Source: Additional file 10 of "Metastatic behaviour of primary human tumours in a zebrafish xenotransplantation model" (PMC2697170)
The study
The authors label human tumour tissue or cells, and non-tumour controls, with a fluorescent dye, implant them into 2-day-old zebrafish embryos, usually in the yolk, and follow the labelled cells in the live, transparent fish to test how they behave in the host.

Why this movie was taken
It is a close view of human pancreatic tumour material in a live Tg(fli1:eGFP) zebrafish, 3 days after transplantation, in the region of the caudal vein. Green is eGFP under the fli1 promoter, an early endothelial marker, so it outlines the vessels. The implanted human cells were labelled with the red dye CM-DiI according to the methods; where red overlaps green it appears yellow or orange. Single panel, 174 frames, described as real-time. Frame interval, scale, exact microscope and orientation are not given, and no vessel is labelled in the frames. Whether a tissue fragment or dissociated cells were implanted is not stated in the caption.

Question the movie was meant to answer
Where is the labelled cell relative to the green vessels, and do its position, shape or speed change over time, if at all?

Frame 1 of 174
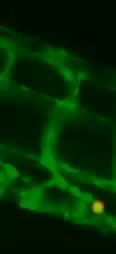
The host's tail circulation is the setting here: an endothelial network into which human pancreatic tumour cells may have strayed three days after implantation. The fli1:eGFP endothelium forms a segmental vessel that joins a dorsal longitudinal vessel at one end; at the other it meets a second longitudinal vessel, probably the caudal artery, and continues by a fork into a ventral meshwork, probably the caudal vein plexus. In zebrafish a segmental vessel can connect to both axial vessels while it is being remodelled into artery or vein (PMC6737902). The meshwork surrounds unlabelled spaces, which could be lumens or tissue gaps because the reporter marks endothelium, not blood. The body narrows toward the side where the labelled cell lies, and the segmental vessel's dorsal end leans that way, so that side is probably the tail. Venous blood should then run away from it, toward the head.

One compact, rounded CM-DiI-positive body, probably a single tumour cell, lies at the plexus, beside or over the endothelium. It shows no visible protrusions, as expected of a cell that is suspended, lodged or not spreading. A projected view cannot separate a cell inside the lumen from one against the outer wall, and a host cell with acquired dye remains possible.

A circulating cell should be swept along, a lodged one should stay or jiggle with the pulse, and a crawling one should change shape and advance slowly. One frame cannot tell them apart.

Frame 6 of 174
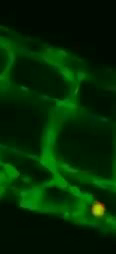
The tumour cell is not being swept along in free flow, but it is not rigidly fixed either. It holds still at first, then shifts about a fifth of its own diameter toward the ventral edge of the plexus (if the orientation I assumed is right) and slows, while the neighbouring endothelium stays put. The movement therefore belongs to the cell, not to the fish or stage.

The cell stays round and extends no visible protrusion. If "real-time" means a fraction of a second between frames, this step is too fast for crawling, which usually covers micrometres per minute. Blood pressure or flow probably nudged a loosely held cell, although one step cannot separate pulsatile jiggling from the start of a slow slide or roll.

I would revise my earlier reading of the overlap: the green-channel signal travels with the cell and outshines the nearby wall, so it may be bleed-through or the cell's own fluorescence and is weak evidence of endothelial contact.

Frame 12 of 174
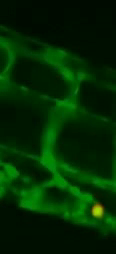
The tumour cell settles after its nudge. It creeps on in the same ventral direction, by only about a tenth of its diameter, and almost stops by the end, while the adjacent endothelium stays in place. It does not spring back. This looks like a loosely held cell coming to rest against some resistance, perhaps a vessel wall or narrowing, as the push on it fades.

A narrow DiI fringe stays on the cell's dorsal side as the cell slows, so it is neither a trailing protrusion that retracts nor a lag that depends on speed. A small fixed offset between the two channels, or added eGFP signal from endothelium beneath the ventral side, would produce it. The cell stays round and shows no clear protrusion, so nothing here suggests crawling.

The missing rebound does not yet exclude pulsatile rocking: larval hearts beat about two to three times a second, and at ordinary video rates these frames might span less than one beat. A later return would favour rocking, whereas another step onward would favour sliding or rolling.

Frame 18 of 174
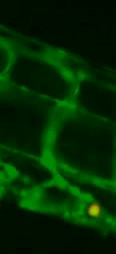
The tumour cell pauses, then moves off in a new direction, so it had not come to a lasting rest. It stays almost still at first, drifts slowly back toward the plexus meshwork near the base of the segmental vessel, probably headward, and makes its largest step at the very end. In total it moves about a quarter of its diameter, while the surrounding endothelium keeps its place.

The path runs mainly along the plexus rather than dorsally back over the earlier ventral shift. This is neither simple rocking about one point nor a continued ventral slide. The cell remains round, with no clear protrusion leading the move, which again argues against crawling if the playback is truly real-time. A loosely held cell pushed by uneven flow inside a channel would fit, but a cell outside the vessel rocked by the moving wall or tissue remains possible. Its late speeding-up could begin a longer excursion or one swing of a curved oscillation.

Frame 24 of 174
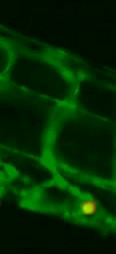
The tumour cell is now being carried along the plexus, away from its earlier ventral resting place and toward the meshwork near the segmental vessel's base. It covers about half its diameter, nearly twice what it covered in the previous six frames, while the endothelium beside it neither shifts nor visibly bends. The late speeding-up at frame 18 therefore led into a longer excursion, which weakens small rocking about a fixed point, though a wide swing could still reverse.

A passive cell sliding or rolling along a channel would fit, and rotation cannot be seen on such a smooth, round body. The brief holds between steps are weak evidence of drag, because the picture seems to refresh only every few frames. Whole-tissue motion is less likely as the driver because neighbouring walls stay still.

No protrusion leads the way. The faint DiI rim on the trailing side lies where less eGFP-labelled endothelium overlaps the cell, so overlap alone can explain it. The path follows the plexus and is probably headward, as venous return should be; this is consistent with a position inside a vessel, but projection leaves it unproven.

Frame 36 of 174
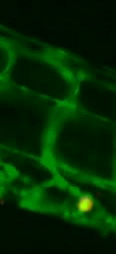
The tumour cell keeps moving along the plexus toward the segmental vessel's base, but more slowly. It covers a little over a third of its diameter in these twelve frames, against nearly half in the previous six, and now overlaps the end of the endothelial strand descending from the vessel's fork. The endothelium stays put. With no reversal, a sustained push that varies in strength, or resistance that varies, fits better than rocking in place. The small holds and steps within the interval follow the picture's refresh and cannot be read as a heartbeat.

The cell looks brighter, larger and slightly oval in the last frame. Its apparent size rises and falls every two or three frames throughout the interval, so the enlargement is a display flicker rather than swelling; the oval shape is less easily dismissed and could reflect an uneven cell turning or being mildly pressed. No clear protrusion leads, so this is not good evidence of crawling. Overlap with the strand does not show whether the cell is entering a lumen or passing over or under it.

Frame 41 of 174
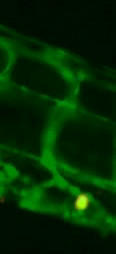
The tumour cell speeds up as it moves along the plexus toward the segmental vessel's base, with a clear dorsal component. It covers nearly a third of its diameter in five frames, about twice the previous pace, without reversing, and the endothelium stays fixed. As it moves, it uncovers a curved piece of endothelium at the end of the descending strand, so it is passing this wall rather than lodging at it. That suits passive displacement under a persistent but uneven push, though its depth relative to the wall is unknown.

The cell now looks consistently oval, its long axis about a third longer than its short one and lying roughly across its path. The shape holds over several frames despite the size flicker, so it is probably real. Squeezing through a narrow channel would usually lengthen a cell along its travel, so a naturally uneven cell turning, or one pressed against a surface, seems likelier. No protrusion leads it.

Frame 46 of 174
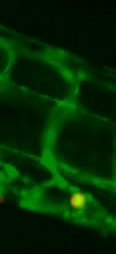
The tumour cell keeps working its way past the end of the descending endothelial strand, still toward the segmental vessel's base. It covers about a third of its diameter in five frames, the same raised pace as before, with a slight dorsal drift. The curved endothelium behind it is further uncovered and does not visibly bend, so the cell is not dragging that wall along. A passive cell pushed along a channel still fits best, although the source of the push is unseen.

The cell also changes from oval to nearly round, so the elongation was temporary. An uneven cell turning, or one relaxing after being pressed against a surface, could explain this.

The DiI-rich rim now lies on the leading side, whereas earlier it trailed. The strand's eGFP now overlaps the cell's trailing side, so the rim marks the side with least endothelium over or under it. Overlap is enough to explain the switch, without a rotating cell or a leading bulge, and no distinct protrusion extends.

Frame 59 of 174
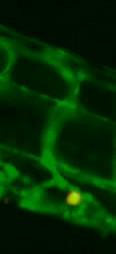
The tumour cell has slowed to under half its recent pace but keeps moving past the descending endothelial strand. It covers about a third of its diameter over these 13 frames, roughly what it covered in the previous five, with no clear reversal. The endothelium stays fixed and the lobe behind the cell is further exposed, so a persistent push of varying strength, or varying drag, still fits.

The cell's leading edge now reaches the unlabelled space between the strand and the ventral channel. Because fli1:eGFP marks endothelial cells rather than blood, this space could be the lumen of the vein rather than a gap between channels. Further entry would not by itself settle this. The cell stays compact and the DiI-rich rim still lies on the side away from the strand, as expected if the strand's eGFP hides it on the trailing side.

A small, dim DiI-positive body has also come into view beyond the plexus's headward end, and it drifts about a third of the cell's diameter the opposite way. Tissue motion carrying both is therefore unlikely.

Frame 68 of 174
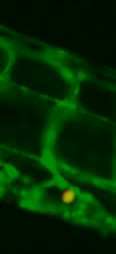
The tumour cell is leaving the endothelial wall it was passing and moving into the unlabelled space beyond. It covers about 0.4 of its diameter, somewhat faster than in the previous interval, while the endothelium stays fixed. The lobe behind it is further uncovered, with a thin dark gap opening on the cell's trailing side.

The cell does not shoot forward as it clears this edge, so free, fast flow is not carrying it here. It may still touch a wall above or below the focal plane, or flow may be weak. A tissue gap outside the vessel also remains possible.

The cell is mildly oval across its path and shows no leading protrusion. Its eGFP-channel signal weakens but persists away from the wall. The part that weakens matches the overlapping endothelium being left behind; the part that persists belongs to the moving body itself and is probably bleed-through or autofluorescence. The small DiI-positive body beyond the plexus edges a little further the opposite way.

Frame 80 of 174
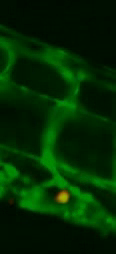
The tumour cell continues into the unlabelled space, now separated from the wall it left by a wider dark gap. It advances about 0.4 of its diameter over these twelve frames with no sustained reversal, and the surrounding endothelium stays fixed. Its modest pace persists away from that wall, so friction against it cannot be the only brake. Weak flow in a lumen would fit, but so would contact with a surface above or below.

The small, dim DiI-positive body near the plexus's headward ventral corner drifts about a fifth of the cell's diameter the opposite way, so the two are not simply carried by shared tissue movement. It may be debris, a cell fragment or an out-of-focus cell. It brightens midway and then dims, probably by changing focus or detection.

By the end the cell looks slightly elongated, with the DiI-rich rim on its leading side. That side faces the unlabelled space, so the rim again lies where endothelium does not overlap the cell; a small bulge is possible, but one brief shape is not evidence of crawling.

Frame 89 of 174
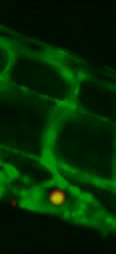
The tumour cell keeps drifting through the unlabelled space toward its far endothelial border, covering about 0.4 of its diameter with no clear reversal while the endothelium stays fixed. Its pace has changed little since it left the earlier wall, so losing that contact did not release it into fast flow. Weak flow in a lumen, or drag against an unseen surface above or below, remains likely.

The slight elongation at frame 80 disappears as the cell becomes nearly round, so it was not a lasting protrusion. The DiI-rich rim moves from the leading side to the dorsal side, which now faces the darkest part of the space while the ventral channel's eGFP lies under the other side. Changing overlap with endothelium explains this shift, so it is not evidence that the cell is turning.

The small DiI-positive body again drifts the opposite way, by about a fifth of the cell's diameter, confirming independent movement.

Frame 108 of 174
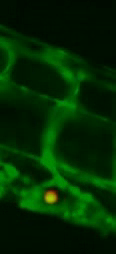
The tumour cell nearly stalls in the unlabelled space for about two thirds of the interval, then resumes its drift toward the far endothelial border. It makes no net progress between frames 90 and 101, and then covers almost half its diameter in seven frames. Its leading side now closes on the broad endothelium ahead, which stays fixed. It restarts without any visible change in the wall, so a barrier did not hold it; a fluctuating push suits this better.

The small DiI-positive body does the reverse. While the cell is stalled the body moves about half a cell diameter tailward, reaching the plexus's ventral corner, and then it almost stops and fades as the cell restarts. A to-and-fro component acting on both, added to their opposite drifts, would produce this alternation: one phase would hold back the headward cell and hasten the tailward body. One cycle is not enough to establish it.

The DiI-rich rim stays dorsal, on the cell's darker side, so I see no evidence of rolling. The cell remains compact, without a leading protrusion.

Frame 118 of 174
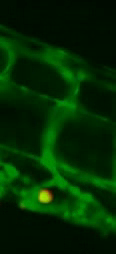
The tumour cell reaches the broad endothelium at the far side of the unlabelled space and begins to overlap it, without stopping there. It advances steadily by a little under half its diameter, nearly twice the average pace of the previous interval, which included the stall. The endothelium ahead neither bends nor shifts, so the cell is probably passing above or below this wall, or along a lumen whose near or far wall lies in the same view, rather than pressing against it. Passive transport by weak flow still fits, with no protrusion leading.

The cell's eGFP-channel signal brightens as it meets the endothelium, probably through added overlap. The DiI rim swings from dorsal toward the trailing side, which now faces the unlabelled space, as overlap predicts without any turning.

The small DiI-positive body is visible again at the plexus's ventral corner, so its earlier fading was a loss of detection, not of the body. It barely moves while the cell runs, which extends the alternation seen in the previous interval.

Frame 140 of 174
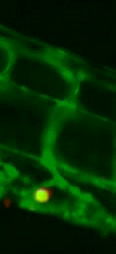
The tumour cell stalls over or under the broad endothelium for about three quarters of the interval, apart from a slight dorsal shift, and then resumes its advance. It covers only about a quarter of its diameter in 22 frames, nearly all of it after frame 135. The endothelium neither bends nor shifts.

A second dim DiI-positive body comes into view just outside the plexus's ventral corner and moves about half a cell diameter tailward; the earlier small body, now farther along the ventral edge, moves slightly more. Both travel mainly while the tumour cell is held and slow when it restarts. This is the second such alternation, so a pulse that drives all three forward together is unlikely. A to-and-fro push added to opposite drifts fits better, perhaps in neighbouring channels, although no endothelium is visible around the newcomer.

The DiI rim stays on the trailing side, facing the unlabelled space, but in the last ten frames it extends into a short, dim wedge that overlap alone does not explain. A trailing membrane tail or a faint body behind the cell is possible. No protrusion leads.

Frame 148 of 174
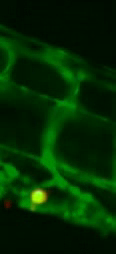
The tumour cell is moving again over or under the broad endothelium, now with a slight ventral drift instead of its earlier dorsal one. It covers a little over a quarter of its diameter in eight frames, while the endothelium neither bends nor shifts. The two small DiI-positive bodies hardly move, so the cell's run again coincides with their pause.

A faint DiI-positive streak now spans the gap between the plexus's ventral edge and the cell's leading underside. It starts from the small body already at that edge and lengthens dorsally until it meets the cell, so that body stretching or passing in projection is likelier than a protrusion growing from the cell. A membrane tether or real protrusion remains possible; persistence and movement with the cell would support either.

The dim wedge on the trailing side moves with the cell and shrinks to almost nothing, so it was a brief feature, whether a retracting tail or a faint object behind the cell.

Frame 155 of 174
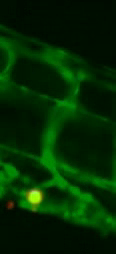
The tumour cell advances over or under the broad endothelium and then slows, now without the earlier ventral drift. It covers about 0.3 of its diameter, almost all of it before frame 152, while the endothelium stays fixed.

The DiI-positive streak does not travel with the cell. It stays nearly still as the cell slides across it, then shifts slightly the opposite way at the end. That counts against a protrusion or a dragged tether, and favours a separate small body overlapping the cell in projection, though a fibre anchored to the wall is not excluded.

The outer dim body holds while the cell moves, then travels about a fifth of a cell diameter toward the plexus corner as the cell slows. This repeats the earlier alternation and supports a fluctuating push added to opposite net drifts, although no vessel wall is visible around that body.

The trailing DiI rim fades as the cell becomes surrounded by endothelium on both sides and stays round, so overlap rather than turning or a new protrusion explains it.

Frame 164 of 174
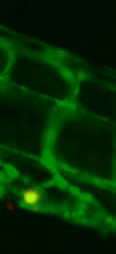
The tumour cell moves slowly over or under the broad endothelium through most of the interval and picks up only at the end, covering a little over a quarter of its diameter. Neither the cell's round shape nor the fixed endothelium gives any sign of crawling or wall deformation.

The DiI-positive streak continues the opposite way, by about a quarter of the cell's diameter, and now lies behind the cell's trailing underside at the plexus's ventral edge. The cell has therefore passed it, which further weakens the protrusion and tether readings; a separate small body is likelier. Its brightness only flickers, so it has not faded. The outer body moves little after its advance at the start.

This is the third slow phase of the cell in which a small body makes its larger advance. The slow phases come about 30 frames apart, which suggests a slow rhythm in the push; without a frame interval it cannot be matched to the heartbeat. The brief holds between steps are the picture's refresh and say nothing about drag. An intraluminal position remains probable but unproven.

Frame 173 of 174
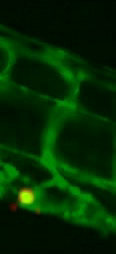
The tumour cell is still carried passively onward, and it is now clearing the broad endothelium. It covers about a third of its diameter as another run begins. The fixed wall is uncovered behind it, while its leading side reaches the unlabelled space beyond. The cell stays round, with no protrusion. Its DiI outline is about a fifth wider than at the start, a gradual change that probably reflects focus or brightness, since a real flattening cannot be separated from it here.

The outer DiI-positive body moves roughly a quarter of the cell's diameter the opposite way, closing on the plexus corner, while the spot at the ventral edge hardly advances along the plexus. Only the spot pauses this time, so the alternation is not exact for both bodies. Opposing weak flow in neighbouring channels remains possible, though no wall is visible around the outer body.

Across the movie, the cell travels several diameters past stationary endothelium without sustained reversal, probably headward, as venous return should run. If playback is real-time, that is too fast for crawling and favours slow transport within a vessel, but projection leaves luminal position unproven, and nothing here demonstrates invasion or extravasation.

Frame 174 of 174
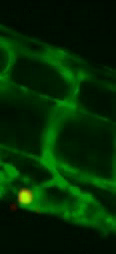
The tumour cell is still moving when the movie ends, so it has not lodged or settled in the plexus within this recording. In this single frame step it advances by roughly a tenth of its diameter in the same direction, clearing slightly more of the broad endothelium, which stays fixed. One step is too short to say whether the small DiI-positive bodies are moving or holding.

The cell looks a little narrower, but all the DiI-positive bodies dim together, as they have repeatedly every two or three frames, so this is a display flicker rather than squeezing or loss of dye. No protrusion appears.

Weak, uneven flow carrying a passive cell through a caudal plexus channel remains the likeliest explanation. Where the cell eventually stops, and whether it lies inside the lumen, remain unanswered.

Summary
The host's fli1:eGFP endothelium forms what looks like a caudal vein plexus beneath a probable caudal artery and a segmental vessel. One round CM-DiI-positive body, probably a human tumour cell, starts beside the endothelium (frame 1). It shifts slightly ventrally (1–12), then travels along the plexus, probably headward as venous return should run. It passes the descending endothelial strand (about 36–59), crosses an unlabelled space (about 68–108), passes over or under broad endothelium (about 118–164), and is clearing it at the end (173–174). Net travel is about five and a half diameters, while the endothelium neither moves nor bends. No lasting protrusion leads and the cell never lodges. Progress is interrupted by slow phases at about 90–101, 118–135 and 152–163. Weak, fluctuating flow moving a passive cell is the likeliest mechanism, although blood is unlabelled and flow unseen. The picture refreshes only about every three frames, so finer stop-and-go carries no biology. There is no clock; times are frame numbers.

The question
The movie answers this partly. Position clearly changes: the cell moves from beside one wall (1), past the strand (36), into the unlabelled space (80), across the broad endothelium (140) and to its far side (174). Shape stays compact, with a brief oval phase (about 37–43) and a dim trailing wedge (about 130–148). Speed is mostly 0.3–0.6 diameter per ten frames, falling to almost nothing in the first two slow phases; absolute speed cannot be given. In the authors' companion day-1 movie a DiI-positive body moves several times faster per frame in its own diameters, so transport here looks slow if both play at the same rate. Projection leaves unresolved whether the cell is inside a vessel. Crawling, invasion and extravasation are not demonstrated.

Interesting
1. Two small DiI-positive bodies drift opposite to the cell, one by more than two cell diameters. They advance most while the cell is held (90–101, 118–135, 152–163) and mostly pause while it runs, at intervals of about 30 frames. A shared to-and-fro push added to opposite drifts would do this. Confidence is moderate for the alternation, low for its cause, and the outer body follows it only partly. Labelled erythrocytes with timestamped imaging and heartbeat recording would test it.

2. The cell moves slowly even away from visible walls (68–108). Weak flow, a tight fit or transient adhesion could explain this. Confidence is moderate for passive transport, low for adhesion. Adhesion blockade and inert beads of matching size would separate these.

3. The cell carries its own eGFP-channel signal, nearly constant once overlapping endothelium is allowed for, whereas the small bodies show far less of it for their DiI. Bleed-through remains possible only if the cell's DiI, which looks saturated, is much brighter than displayed; autofluorescence or a host cell with acquired dye are alternatives. DiI can pass to host cells and persist in dead ones (PMC10353338). Single-dye controls, a human-specific marker and a macrophage reporter would test this. The shifting DiI rim lies where endothelium overlaps least, so it is not evidence of rolling.

